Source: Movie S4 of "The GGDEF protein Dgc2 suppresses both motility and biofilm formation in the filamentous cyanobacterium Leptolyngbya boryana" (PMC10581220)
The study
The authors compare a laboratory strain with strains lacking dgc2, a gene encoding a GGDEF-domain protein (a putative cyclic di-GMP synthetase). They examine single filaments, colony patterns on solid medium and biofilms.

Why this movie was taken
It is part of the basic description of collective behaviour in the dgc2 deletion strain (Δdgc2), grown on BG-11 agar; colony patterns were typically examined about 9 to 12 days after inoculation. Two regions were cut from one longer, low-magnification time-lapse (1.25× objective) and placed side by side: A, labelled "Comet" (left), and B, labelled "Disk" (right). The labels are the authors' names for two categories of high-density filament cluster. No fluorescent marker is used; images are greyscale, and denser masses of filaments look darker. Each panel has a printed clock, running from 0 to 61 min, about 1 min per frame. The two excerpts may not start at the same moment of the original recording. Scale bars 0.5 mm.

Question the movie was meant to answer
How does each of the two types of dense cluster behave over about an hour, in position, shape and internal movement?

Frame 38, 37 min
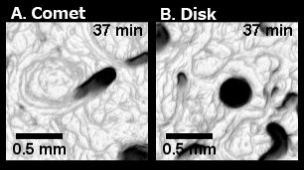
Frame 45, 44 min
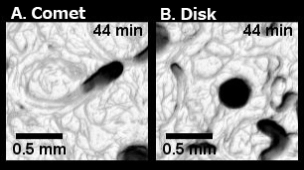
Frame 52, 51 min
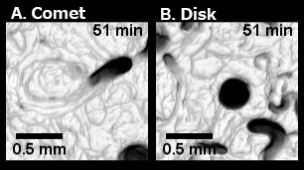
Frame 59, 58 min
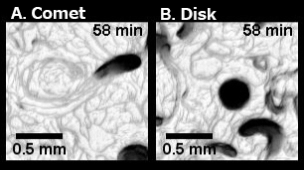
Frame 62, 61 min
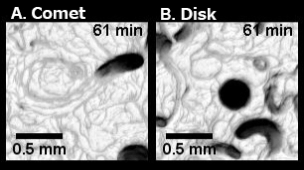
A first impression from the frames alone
A thin bundle closes into a ring that tightens and fills, while an earlier neighbour uncoiled. Seen: a slender bundle hooks left, closes by roughly 50-58 min, and becomes a smaller, greyer ring by 61 min. Another bundle on the same side coiled to a similar size at about 29-31 min but slid out again. Inference: ring closure may have a threshold, for example whether the head meets its own tail before the tail has passed. This could be disk nucleation at very low filament number.

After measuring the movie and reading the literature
Small bacterial ring opens minutes after clip ends
A thin stream of gliding cyanobacterial filaments curls into a small tightening ring, but the longer recording shows the ring flattening within about five minutes of the clip's end and its filaments gliding away along a trail, so it was not the start of a lasting disk.

The test that the first reader's threshold idea needs, bundle length against ring circumference over many coils, could not be run: filaments and bundle ends are not resolved, and my automatic census failed its check. The simpler test, following this ring past the clip, could be run and went against the idea.

Leptolyngbya filaments glide on agar along earlier trails, gathering into travelling comets and rotating disks. Beside the large disk a thin stream closes into a small ring. This is real: from frame 50 the faintest part of its rim is clearly darker than its centre, its radius shrinks from about 80 to 50 um, its core darkens, and local mass doubles between frames 44 and 58. In the parent movie its score reaches 49, against a maximum of 25.7 at 150 random mesh positions. The neighbour did curl and slide out in frames 23-35.

Two details change the meaning. The ring was fed by two heads, entering an area already outlined by trails. And the clip stops just before the outcome. Movie S4B is cut from S3B (matched at 0.96-0.97). There the hollow is present at clock 63 and gone at 66, with no dark body left standing; small clusters then glide left along a horizontal trail at about 15 um/min. The first reader's own refutation condition, opening soon after 61 min, is met. Later scores of 12-24 at the site lie within the mesh range.

Movie S7 gives a comparison. One hollow orbit closed by about 120 min and stayed dark beyond 800 min, as the authors report (Fig. S9B). A second ring there closed at 84-94 min, filled, and left as a comet by about 130; a third, larger ring never filled. So 1 of 4 followed rings became a disk, and 2 of 3 that tightened did not. These were picked by eye and probably come from one plate.

Why a ring opens is untested. A touching trail, few filaments or the passing dense bundle are possible. Direction alone is not enough, since this counter-clockwise ring also failed, although counter-clockwise disks dominate (Fig. S8).

Fig. S6B shows the ring at 60 min without comment. Circular orbits coalescing head to tail, and comets moving tentatively on circular trails, are published for Pseudanabaena (PMC8365994). What remains is a small detail: tightening alone does not commit a ring to becoming a disk.

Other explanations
1. Birth of a lasting disk: about 3%. For: tightening, darkening, filling core to 61 min. Against: hollow lost by clock 66 with no stationary dark body left, mass leaves along the trail.
2. Closure threshold, bundle length against circumference: about 10% as the reason the two coils differed. For: one closed, one did not. Against: the closed one opened too; n = 1 each; two heads fed the ring, so its own length is undefined. Untested.
3. Turning direction decides duration: about 20%, untested. For: the ring was counter-clockwise, the neighbour clockwise by eye, and Fig. S8 shows 15-21 counter-clockwise against 0-5 clockwise disks at each time; counter-clockwise comet turns last longer. Against: the counter-clockwise main ring also aborted, and the S7 ring that became a comet also appears to close counter-clockwise.
4. Disturbance by the dark bundle passing to the lower right at clock 63-80: about 25% as a contributing cause. For: timing, nearness. Against: no visible contact before flattening.
5. Artefact: under 3%. Frame differences are even, the event is in two separately encoded movies, and its score exceeds all 150 null positions.

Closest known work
Nearest: PMC8365994 (Pseudanabaena sp. NIES-4403, opened by passages). Same: clusters enter small circular orbits that sometimes coalesce when head and tail attach, giving disks; a self-following orbit is proposed; simulated orbits are transient, likened to comets moving tentatively on circular trails; some disks revert to comets, described as after collision with a comet. Differs: species; no length threshold found in the passages read; I found no account there of a ring that tightened and then opened without collision.
PMC10581220 (source, opened): same strain, hollow orbit shrinking to a disk (Movie S7); differs in that this one lasted about 700 min.
PMC4284469 (Phormidium sp. KS, opened by passages): filaments wound into ring-shaped bundles; persistent spirals.
PMC11578882 (opened by passages): filaments wander through bundle networks without being trapped in loops, in agreement.
PMC5072692 (Paenibacillus, abstract only): moving colonies spiral and become static; different motility.
Left as new: only that 2 of the 3 tightening rings followed here aborted, a small detail of a published process.

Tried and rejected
Automatic ring census over S3 B-D (1,590 tracks): discarded, since the montage showed mesh cells, panel edge and passing comets counted as rings, and it missed this known ring. Its weak darkness-lifetime correlation (rho 0.18) is not used. Automatic ring fitting in S7 wandered to neighbouring loops after 110 min; only the visual sequences and blob darkness (75 at 110 min, 139 at 150, about 160 at 500-800) are used. The first S3 fit used a wide window and jumped to an adjacent mesh cell; replaced by tight searches. Searches on vortex stability and active-polymer spirals gave no closer match. Not run: bundle length against circumference; hand-scored fates of all rings in S3.

